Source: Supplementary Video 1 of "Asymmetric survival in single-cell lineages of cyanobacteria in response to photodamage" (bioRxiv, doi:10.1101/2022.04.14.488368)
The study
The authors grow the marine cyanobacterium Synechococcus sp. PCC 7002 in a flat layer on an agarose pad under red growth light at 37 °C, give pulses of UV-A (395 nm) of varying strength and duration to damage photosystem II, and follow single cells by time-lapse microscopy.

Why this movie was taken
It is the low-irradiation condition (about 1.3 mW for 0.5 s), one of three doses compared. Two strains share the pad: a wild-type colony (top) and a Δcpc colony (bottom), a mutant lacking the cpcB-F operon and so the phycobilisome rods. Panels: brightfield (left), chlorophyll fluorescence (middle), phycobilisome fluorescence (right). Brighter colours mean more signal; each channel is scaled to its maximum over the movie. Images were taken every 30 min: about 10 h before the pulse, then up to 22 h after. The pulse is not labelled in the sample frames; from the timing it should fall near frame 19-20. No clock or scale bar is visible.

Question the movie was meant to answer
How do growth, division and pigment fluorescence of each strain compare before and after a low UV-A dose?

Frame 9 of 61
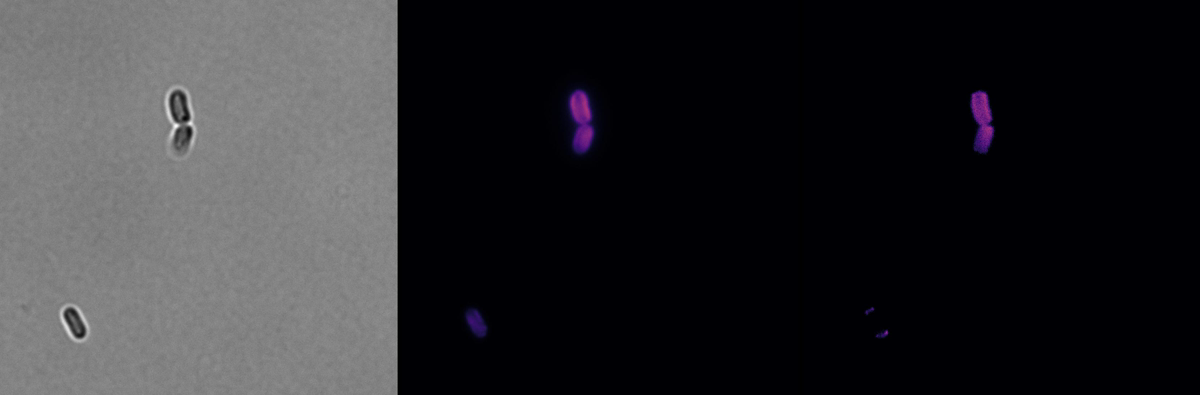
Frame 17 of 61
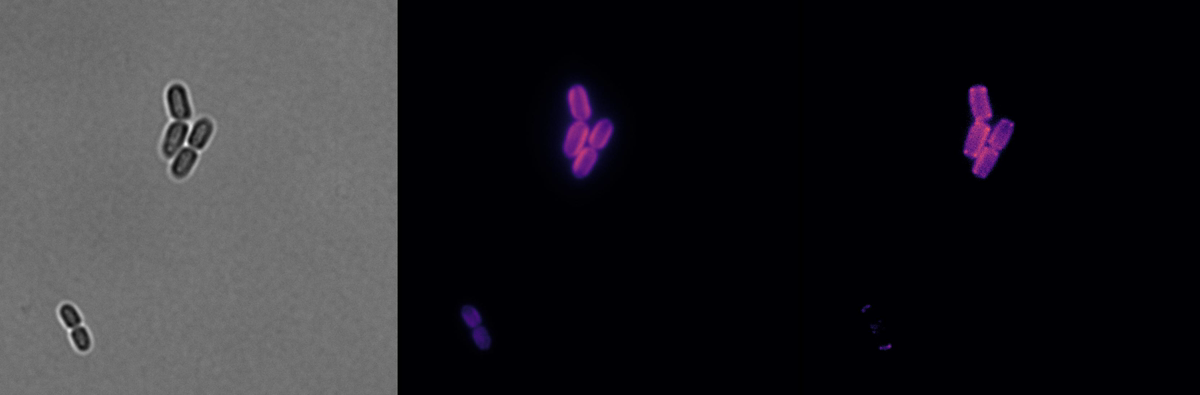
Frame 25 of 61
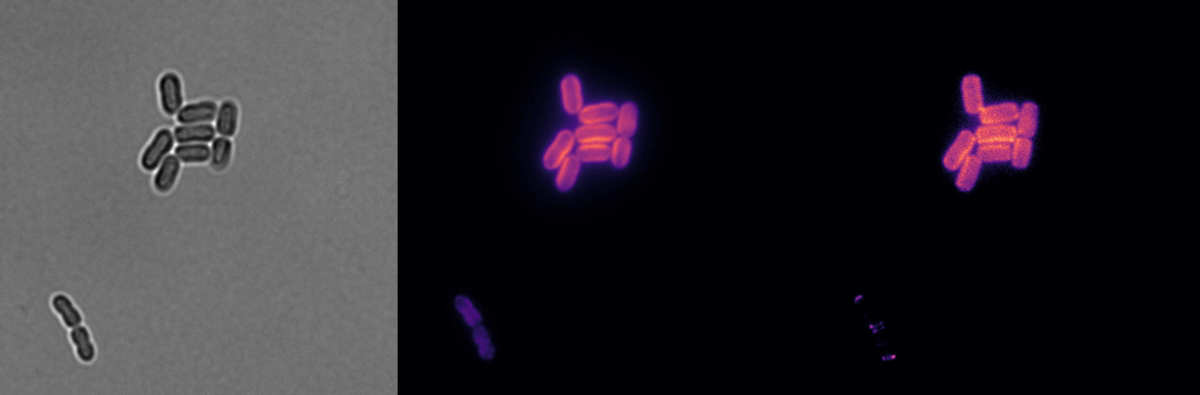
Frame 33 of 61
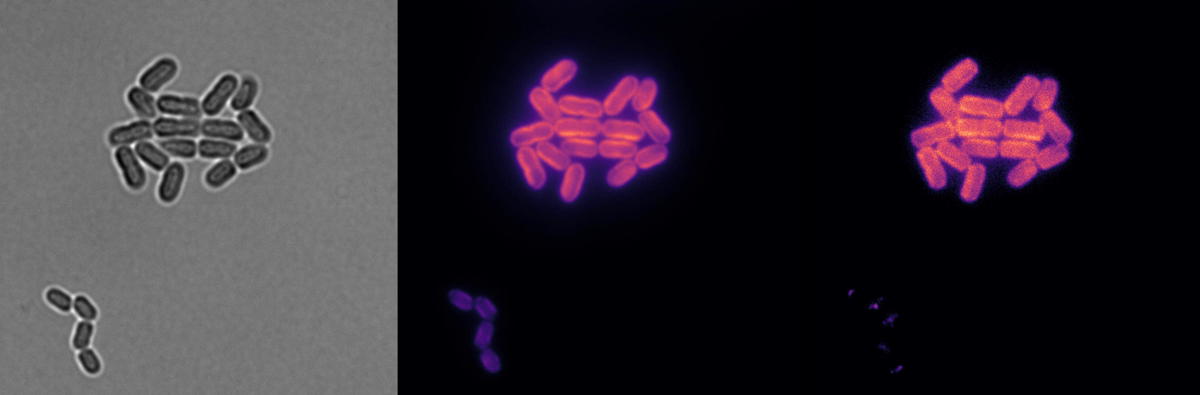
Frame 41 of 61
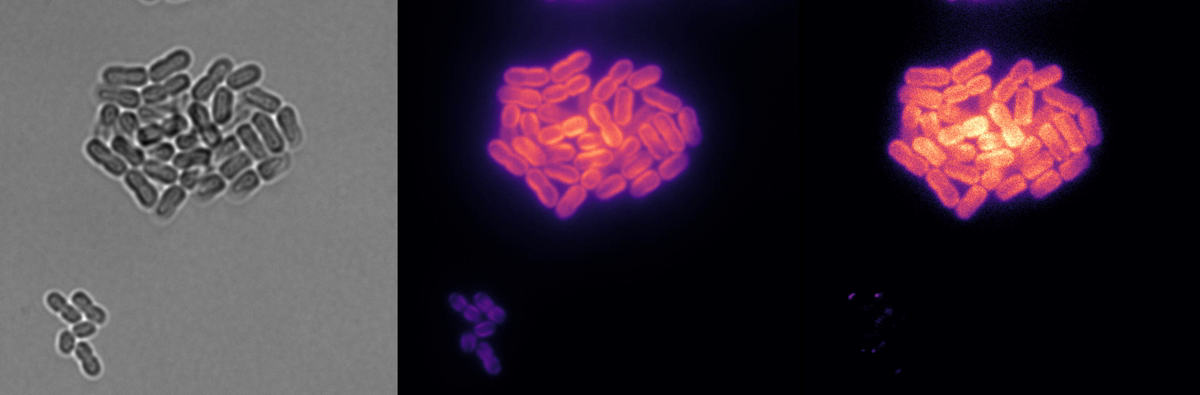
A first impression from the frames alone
At the pulse, rod-less and wild-type cells share the chlorophyll dip and both gain phycobilisome-channel signal. Earlier measurements put the wild-type phycobilisome rise at about a quarter between frames 19 and 20, with a one-frame chlorophyll dip of about an eighth in both strains. In the sheets, wild-type cells are clearly brighter at frame 21 than at 19. The Δcpc pair shows stronger foci, especially at its junction, which weaken by frames 25-26. Δcpc has no rods, so rod detachment alone cannot explain a similar chlorophyll dip or its own flare. The UV-A target may instead lie at the allophycocyanin core, the core-photosystem junction or photosystem II, or the dip may come from the illumination. The antenna signal relaxes over hours while chlorophyll recovers in one interval, so the two effects may have different causes. The mechanism is inference.

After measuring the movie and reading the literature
UV-A pulse shifts pigment glow in both strains
Just after a weak UV-A pulse, one normal and one antenna-rod-less cyanobacterial colony both dim briefly in the chlorophyll channel and brighten in the antenna channel, but the empty pad brightens too in that frame, and the paper already plots the cell changes.

Cyanobacteria gather light with phycobilisomes, whose outer rods feed an allophycocyanin core that passes energy to the photosystems. The Δcpc mutant has no rods. If both strains react alike to UV-A, loss of rods cannot be the whole story. No mock pulse, bead control, lifetime or core-less mutant exists, so cause and mechanism are untested.

What is seen rests, at low dose, on one wild-type colony and one Δcpc pair. At frame 20 the chlorophyll channel falls 10% below trend in wild type and 16% in Δcpc, against sham steps within about 6%, and recovers one frame later. Brightfield masks agree; focus and brightfield level are steady. The phycobilisome channel rises 34% in wild type. In Δcpc the cell body rises above the display floor and foci brighten.

Several measurements go against the first reading. The empty pad also brightens at frame 20 in 3 of 3 movies and falls back by frame 21. This inflates the flare and, by a rough estimate, matches its first-interval decay. Wild-type antenna signal then holds and climbs; only Δcpc relaxes. Foci gain clear contrast in only 1 of 4 Δcpc colonies, and in both intermediate-dose colonies they fall below their pre-pulse level.

The antenna rise repeats in 4 of 4 wild-type and 4 of 4 Δcpc colonies. The chlorophyll dip appears in 1 of 3 movies. At high dose chlorophyll jumps in both strains; at intermediate dose both wild-type colonies and one of two Δcpc colonies jump, and both Δcpc colonies then undershoot. A common lamp fault is therefore unlikely but not excluded. Competing effects fit better: weaker energy transfer or more quenching against brighter, closed photosystem II. That rods are not required is a fair inference. For low-dose Δcpc antenna signal it is weaker, because the floor hides the baseline. Nothing here separates the core, its junction and photosystem II.

Much of this is in the paper. Its text reports the immediate Δcpc phycobilisome rise and return, plotted for 125 traces in Fig. 2h. Fig. 2c and 2g show the chlorophyll notch, which the text passes over, stating no significant change in wild type. Fig. 3h and 3i plot the intermediate-dose spikes. Phycobilisome decoupling by light is known from single molecules (PMC2518951), and uncoupled phycobilisomes are known contributors to whole-cell fluorescence (PMC4673099).

The finding is real in part, mostly already reported or plotted, inflated by background, and open in mechanism. The dose-dependent sign of the chlorophyll step most deserves a controlled repeat.

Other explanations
1. Additive background after the pulse (pad, glass, oil or optics fluorescence, or stray signal). FOR: pad rises at frame 20 in 3 of 3 movies, nearly gone by frame 21. AGAINST as the whole cause: WT excess, low-dose Δcpc foci and high-dose Δcpc body outlast it. Contributor 0.95; sole cause 0.1.
2. Lamp, exposure or detector change at frame 20. FOR: no mock pulse; the dip is in one movie only, with one colony per strain. AGAINST: same pad and microscope run gives opposite chlorophyll signs at other doses, and the two strains dip unequally. About 0.2 for the dip, under 0.05 for the antenna rise.
3. Photosystem II closure or damage alone. FOR: chlorophyll jump at high dose. AGAINST: predicts a rise, not the low-dose dip. About 0.2.
4. Non-photochemical quenching or state transition. FOR: a transient, recovering dip in both strains. AGAINST: orange-carotenoid-protein quenching should lower the antenna channel (established knowledge), which rises. About 0.2.
5. Rod detachment alone. AGAINST: 4 of 4 rod-less colonies respond. It may still add to WT. About 0.05.

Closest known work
- NEAREST, opened: source preprint 10.1101/2022.04.14.488368. States the Δcpc phycobilisome rise and plots the chlorophyll dip. Left as new: only notice of the dip and its dose-dependent sign, and the pad background.
- PMC2518951, opened at passages: strong green light decouples energy transfer in single red-algal phycobilisomes, with a fluorescence rise upstream. Same idea, but isolated complexes, within the rod, not UV-A. Its reference list names Six et al. 2007, UV-induced phycobilisome dismantling in Synechococcus WH8102 (searched, not found in PMC, not opened).
- PMC4673099, opened at passages: uncoupled phycobilisomes contribute to whole-cell fluorescence, more so without ApcD/ApcF. Same confound; no UV-A pulse seen.
- PMC4284473, opened at passages: rod-less CK mutant with a core-only antenna in Synechocystis. Same kind of mutant; no UV-A test seen.
- PMC11006782, abstract only: ApcE in light-induced dissipation intrinsic to phycobilisomes; single molecules, quenching rather than a rise.
- The paper's ref. 18 (mechanical photodamage) was not found in PMC.

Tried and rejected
- Pure background as the whole cause: rejected, WT excess outlasts it.
- Additive offset as cause of the chlorophyll dip: rejected, the halo falls only in proportion.
- Defocus and brightfield-lamp change: no gross change.
- Mask artefact: low-dose changes persist with brightfield masks; the -8% in one intermediate Δcpc colony does not.
- Percent rise in Δcpc: discarded, floor clipping.
- A general Δcpc foci flare: rejected; foci contrast falls in 2 of 2 intermediate colonies.
- WT antenna signal relaxing over hours: rejected.
- Chlorophyll dip as a general pulse response: rejected, 1 of 3 movies.
- Absolute comparison between movies: not attempted, each is scaled separately.

